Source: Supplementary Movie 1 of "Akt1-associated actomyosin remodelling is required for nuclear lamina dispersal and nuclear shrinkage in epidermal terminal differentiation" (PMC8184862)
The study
The authors use rat epidermal keratinocytes (REKs), which differentiate spontaneously in culture after reaching confluency, to study how keratinocytes remove their nuclei during terminal differentiation, and test the roles of the kinase Akt1, the nuclear lamina protein Lamin A/C and the actomyosin cytoskeleton.

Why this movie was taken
It is part of the basic live description of nuclei in differentiating cultures. REKs were transfected with EGFP-Lamin A (shown in grey), which labels the nuclear lamina, and filmed at least three days after confluency on a confocal microscope (Zeiss LSM880 Airyscan). No drug treatment or knockdown is mentioned for this movie. Single panel, 34 frames. The paper gives about 11 h of imaging; the frame interval is probably 20 min, which fits the frame count. No clock or scale bar is seen in the first and last frames; whether each frame is a single section or a projection is not stated.

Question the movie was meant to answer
How do the size, shape and EGFP-Lamin A signal of a labelled nucleus behave over several hours in a post-confluent culture?

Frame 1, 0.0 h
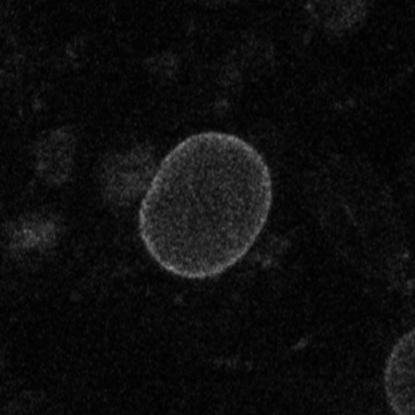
This keratinocyte still has an intact, interphase-like nucleus, although its culture has had at least three days after confluency to begin differentiating. EGFP-Lamin A forms a thin, continuous rim around a smooth oval, with a weaker, fairly even signal inside. The rim is lamin assembled into the meshwork beneath the inner nuclear membrane. The interior signal probably combines the nucleoplasmic lamin pool with some lamina above or below the focal plane.

The lamina stiffens the nucleus, anchors peripheral chromatin and, through LINC complexes, links to the cytoskeleton, so its outline reflects the balance between nuclear resistance and forces from actomyosin, keratin and crowded neighbours. In epidermis, keratinocytes move upward, flatten and finally lose their nuclei while becoming cornified; in other work, this involves DNA degradation and lamina breakdown, with Akt1 implicated in Lamin A/C phosphorylation. Here the film follows whether an unperturbed nucleus keeps its volume, shape and lamina.

There is no visible gap, bleb or collapse, and only a slight flattening along one side, beside a faint, blurred patch that may be a nucleus in another layer. A second labelled nucleus at the field's edge also has a clear rim and offers a partial comparison. This cell's differentiation stage cannot be told from lamin alone.

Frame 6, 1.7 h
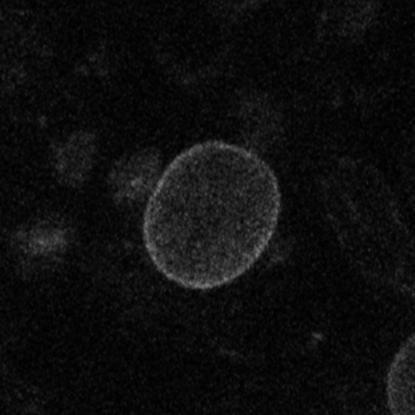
The nucleus yields slightly to a local force and then recovers its smooth outline, while its lamina stays continuous. The side that was slightly flattened, next to the faint neighbouring patch, deepens into a shallow dent over the first 0.7 h, then fills out until the contour is evenly rounded again by 1.7 h.

A reversible dent without a gap or bleb suggests elastic bending of a mechanically competent envelope. The neighbouring patch, if it is a nucleus in another layer, may be pressing on it, but it stays alongside as the dent relaxes, so changing tension in the actomyosin or keratin around the nucleus is just as plausible; neither is labelled.

The nucleus shows no shrinkage; its outline is, if anything, marginally larger, which a small focus change could explain. EGFP-Lamin A still marks a complete rim with a diffuse interior pool, so there is no sign yet of lamina breakdown or nuclear removal.

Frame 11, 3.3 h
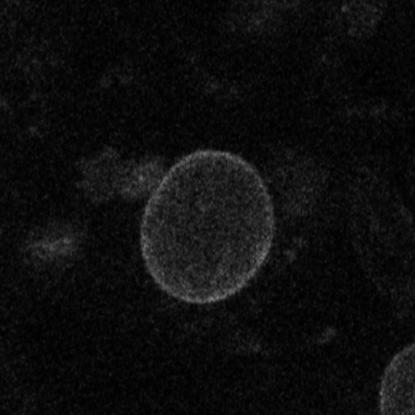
The nucleus gives way again, this time on the opposite flank, and again recovers. From about 2.3 h its upper flank flattens into a slight shoulder beside another faint, blurred patch, which slides along the nuclear edge. By 3.3 h that side is rounded as the patch becomes more diffuse. The match in place and time strengthens the case for local pressing, though cytoskeletal pull could move both together.

The patches are much smaller than the nucleus and shift relative to it, one on the far side closing in on its neighbour. They could therefore be organelles or cytoplasmic material as easily as the nuclei in another layer I suggested earlier.

The long axis also turns slightly, probably through cytoskeletal coupling. The overall displacement is shared by the second nucleus, so it says little about active migration. The lamina dims briefly along the flattened side, perhaps because it tilts out of focus, but shows no clear break. With its area roughly steady and EGFP-Lamin A still in the rim, the nucleus shows no sign of removal.

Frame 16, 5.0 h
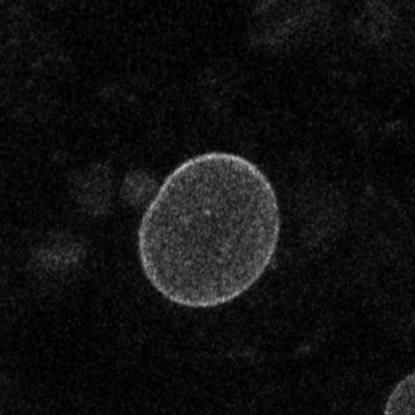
The nucleus bends inward again while its EGFP-Lamin A signal strengthens, the opposite of what lamina loss would give. From about 4.0 h the flank facing the paired patches, apparently the one that dented first, flattens, and by 5.0 h it holds a shallow notch against the nearer, now rounder patch. Renewed indentation here favours contact with that body, though cytoskeletal pull remains possible. The rim follows the bend without a break.

Rim and interior brighten almost entirely after 3.7 h, while the patches do not. Above background, the interior roughly doubles but the rim gains only about 60%, in an outline about 5% larger. Further accumulation of the expressed lamin, part of it in the nucleoplasmic pool, would do this; a focal shift bringing in more of the upper or lower lamina could contribute. Because the rim gains too, wholesale release of lamin into the nucleoplasm is unlikely. A small interior spot, clearest at 5.0 h, could be a lamin focus or a fold in the envelope.

The second nucleus moves away from this one, so the two are no longer displaced together, probably as the cell layer rearranges.

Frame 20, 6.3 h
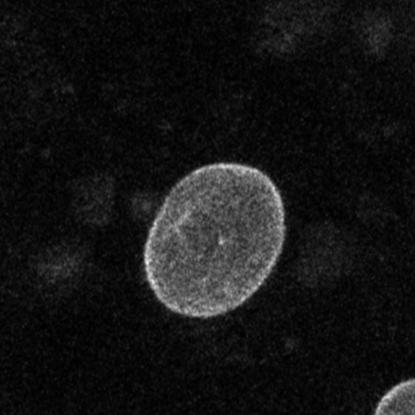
The lamina is now creasing as well as bending, while still enclosing the nucleus. The notch beside the nearer patch eases by 5.3 h, then that flank straightens again. From about 6.0 h, faint EGFP-Lamin A streaks appear just inside it, sharpening by 6.3 h into a short, branched line. This is probably a shallow wrinkle in the upper or lower envelope, as slack or compressed lamina can buckle; a lamin-rich strand inside the nucleus is also possible. The nearer patch fades as the line appears, so pressure from it alone is a weak explanation.

The nucleus narrows slightly and lengthens, without loss of outlined area. Its interior signal rises by about two thirds above background and its rim by about a third, so the balance keeps shifting toward the interior; the second nucleus brightens as well. With the outline unchanged, a focus shift alone is a poor explanation for so large a gain, and continued accumulation of the expressed lamin, including a nucleoplasmic fraction, fits better. A section lying nearer the upper or lower envelope could still add interior signal and reveal an existing fold. I see no gap in the rim, so there is still no evidence of nuclear removal.

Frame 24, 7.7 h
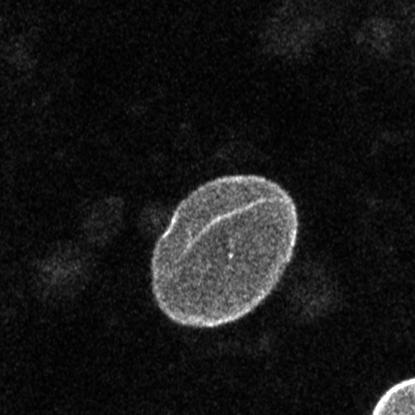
The nucleus is now folding: the short crease has become a long, arched EGFP-Lamin A line running roughly along its long axis and meeting the rim at one end. A longer, faint streak appears by 6.7 h, blurs at 7.0 h, then returns and sharpens by 7.7 h. Its smooth course and junction with the rim favour a fold of the envelope over a free intranuclear strand. The small interior spot also dims at 7.0 h, so focus probably explains part of that flicker.

The notch facing the nearer patch returns from about 7.0 h and is sharp by 7.7 h, as the nucleus becomes more slender. Squeezing across the short axis, by neighbours or actomyosin, would buckle the lamina this way; lost nuclear volume, leaving slack envelope, is an alternative, but any area loss is small. The persistent spot could be a lamin focus or a narrow invagination seen end-on.

Rim signal remains strong and unbroken, so the lamina is deforming without visible disassembly.

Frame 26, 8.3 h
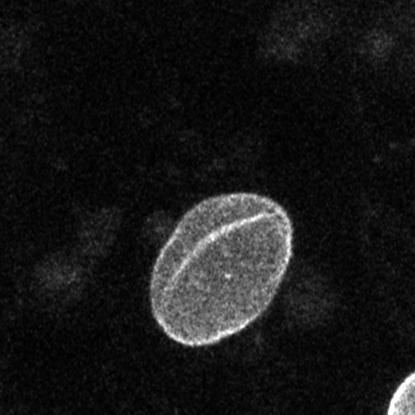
The nucleus folds further: its EGFP-Lamin A crease grows from the rim toward the opposite pole, then broadens into a ribbon by 8.3 h. Its persistence through three frames makes a brief focus flicker an unlikely explanation. The broadening probably means a deeper or more sloping fold, where stacked or tilted lamina gives extra signal; lamin gathering there is possible but unproven.

The flank notch meanwhile eases to a shallow bend, so local indentation is not needed moment by moment to hold the fold. The remaining bend stays near the patch as the nucleus slides past, which favours contact. A nucleus that narrows only slightly while its fold extends fits sideways compression or slack envelope from modest volume loss; one optical plane cannot separate these.

A fine side streak at 8.0 h is gone by 8.3 h, so it may be a transient wrinkle or focus effect. The rim beyond the fold looks weaker but continuous, probably through tilt, so lamina breakdown is still not evident.

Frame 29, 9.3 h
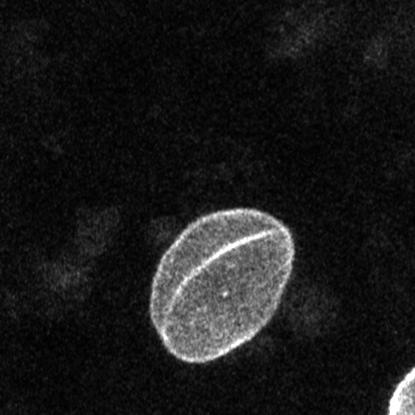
The nucleus now carries a fold running almost from pole to pole, which outlasts the dent beside it. The EGFP-Lamin A ribbon lengthens through 8.7 h and by 9.0 h nearly meets the rim at both ends; at 9.3 h it is narrower and crisper, though its far end is fainter. Meanwhile the flank facing the nearer patch is notched at 8.7 h, straightens at 9.0 h and is rounded by 9.3 h.

A crease that survives this rounding is hard to explain by local pressing alone. Slack envelope, lamina that has set in its folded shape, or a sustained load such as an actomyosin bundle across the nucleus would each fit better; actin is not labelled, so the last is a guess. The outline shows no clear shrinkage, giving little support to major volume loss.

The interior spot dims and then brightens in place, and a faint side streak reappears at 9.0 h, both probably focus-sensitive. The rim remains closed, so nuclear removal is still not evident.

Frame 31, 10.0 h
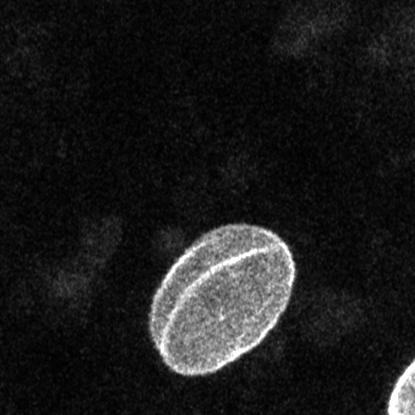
The fold now spans the nucleus as one continuous arc joined to the rim at both ends, dividing off a narrow crescent. Its fainter end fills in by 9.7 h and is bright to the rim at 10.0 h, so the EGFP-Lamin A line behaves as a crease in a continuous lamina. It travels and turns with the nucleus, which fits a feature of the envelope better than an external structure crossing it.

The crescent thins and the nucleus becomes slightly more slender by 10.0 h. Its outlined area, steady until 9.7 h, drops by about 6-7% in the last 20 minutes, the first definite fall. That fits compression across the short axis, the nucleus growing taller at constant volume, or some volume loss; a single plane cannot tell these apart. At the same time, the upper rim softens and its bright edge runs just inside a fainter outline, probably because the envelope slopes there, so a changed section may account for part of the fall. The fine streak near the opposite flank returns and the interior spot gains a short tail, suggesting small wrinkles or an invagination, though focus could contribute. The outline stays closed and the lamin signal strong, so folding proceeds without visible nuclear breakdown.

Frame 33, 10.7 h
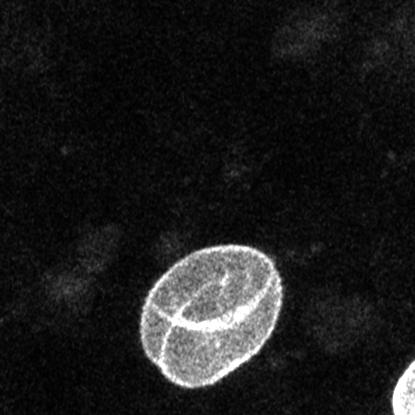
The nucleus switches to a new folding pattern within 40 minutes, much faster than the first fold grew. At 10.3 h the old crease forks midway. By 10.7 h the new branch is a broad, bright EGFP-Lamin A band that runs from flank to flank and crosses the older line. That line keeps its near end but fades toward the far pole, ending in a small hook, so part of the first fold has probably flattened or left focus. The band's width and texture suggest stacked or crumpled lamina, though local lamin gathering could add signal.

The nucleus also becomes rounder: its long axis shortens by about 7% while its short axis widens slightly, so steady compression across the short axis, which I favoured earlier, no longer suffices. Its outlined area falls a further 3-4%, making about 9-10% since 9.7 h. A shrinking, rounding outline over a crumpling lamina fits surplus envelope, from lost volume or from a nucleus growing taller; in endothelial cells, rounded, tall nuclei are wrinkled at constant volume and flat ones are smooth (PMC12910434). Load may also have changed direction as actomyosin or neighbours rearrange. The second nucleus brightens too, so overall intensity is not specific to this folding. The rim stays closed: severe deformation, without visible lamina dispersal or nuclear removal.

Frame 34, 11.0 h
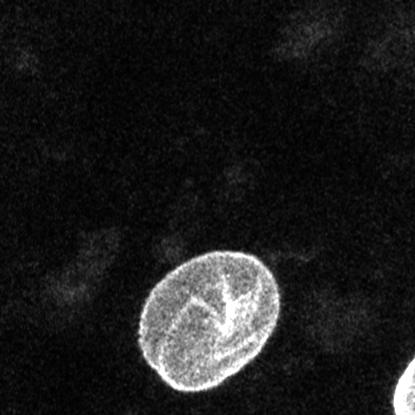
The nucleus reorganises its folds again, this time within 20 minutes. The broad flank-to-flank band loses both ends, leaving a branched, patchy EGFP-Lamin A cluster off-centre. The older crease keeps its end at the rim but now bends sharply toward the cluster, and a new streak lies just inside the nearby flank. This looks like one large fold redistributing into several smaller ones, with the cluster probably crumpled envelope seen partly face-on; a focus shift could add to the change, since the rim is also slightly softer.

Such rapid remodelling weakens my earlier idea that the lamina had set in its folded shape, and fits slack, still pliable envelope under changing load. Local lamin clustering remains possible.

The nucleus ends as a broad oval with a closed rim, and its outlined area falls again by 2-3%, to about 12% below its 9.7 h value. Because it had first enlarged by about 15%, this only returns it to its starting size. Across the film, its lamina goes from smooth to heavily wrinkled and its signal, after a slight early dip, rises several-fold, more inside than at the rim. The late fall in area accompanies the rapid refolding and could reflect rounding up or early volume loss, but there is no collapse, lamina dispersal or nuclear removal. Whether wrinkling precedes removal cannot be told here.

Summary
In differentiating keratinocytes, the lamina supports the nucleus against forces from cytoskeleton and neighbours; its breakdown is thought, from other work, to accompany nuclear removal. Here EGFP-Lamin A marks a smooth, closed oval at 0.0 h. The nucleus dents and recovers by 1.7 h, yields on the opposite flank around 2.3–3.3 h, and is notched again at 5.0 h beside a faint body of unknown identity, so its envelope first behaves elastically. Small creases appear from about 6.0 h. One grows into a long fold by 7.7 h and spans the nucleus at 10.0 h, as the nucleus becomes more slender. By 10.7 h a second, crossing fold forms and the nucleus rounds; by 11.0 h the folds have become a branched, crumpled cluster. From about 6 h the nucleus also travels about half its length, with nearby bodies moving the same way and the second nucleus the opposite, so the layer is rearranging. Lamin signal dips slightly until 3.7 h, then rises steadily, and the rim stays closed. Slack envelope under changing load probably explains the folding. In mouse keratinocytes, tension on A-type lamins falls on differentiation (PMC8051949), which would favour slack; neither force nor nuclear height was measured here.

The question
Partly answered. Outlined area grows about 15% between 0.0 and 5.0 h, stays near that value until 9.7 h, then falls about 12% by 11.0 h, back to its starting size. Its shape goes from smooth oval (0.0 h), to notched (5.0 h), slender and folded (7.7 and 10.0 h; length-to-width ratio 1.2 rising to about 1.45), to broader and crumpled (11.0 h; 1.3). From 3.7 to 9.3 h, EGFP-Lamin A rises above background about 4.5-fold in the interior but under threefold at the rim, and it concentrates along folds; the rim is never lost. Later fold and rim brightness saturates and cannot be compared. Nuclear volume remains unknown, because flattening, rounding up or a focus shift could change area. The movie ends before any removal and shows one complete nucleus, so it cannot say whether wrinkling leads to removal.

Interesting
Fold remodelling speeds up as the outline shrinks. The first fold takes hours to grow at nearly constant area, but the pattern is rebuilt between 10.0 and 11.0 h while area falls. This could mean lost volume, a nucleus growing taller, or a sudden change in cytoskeletal load. I am confident of the folding and the late area fall, unsure of their cause. In the paper's companion movie, one nucleus collapses to under a third of its area within three frames, its lamin gathering into a thick rim, without a long fold first; a neighbour brightens and folds but does not collapse. So wrinkling may not be a required step, and this late area fall is far milder. Z-stacks with labelled actin, plus myosin inhibition or osmotic swelling, would help.

Lamin signal rises in both nuclei while the faint patches hardly change, and in the companion movie one nucleus brightens strongly while another stays dim, which argues against a gain change. The larger interior rise suggests a growing nucleoplasmic pool, or more upper and lower lamina within the section. Continued expression or slower lamin turnover could supply it; focus alone is unlikely at near-constant area. Confidence in the rise is high, in its cause low. A co-expressed nuclear reference, endogenous Lamin A/C staining and FRAP would help; excess EGFP-Lamin A might itself promote wrinkling, testable with low expression or a different envelope marker.

A small interior spot, seen at 5.0, 7.7 and 10.0 h, moves with the nucleus and gains a tail. It may be a tubular invagination or a lamin focus; confidence is moderate to low. Membrane labelling and z-stacks would tell.

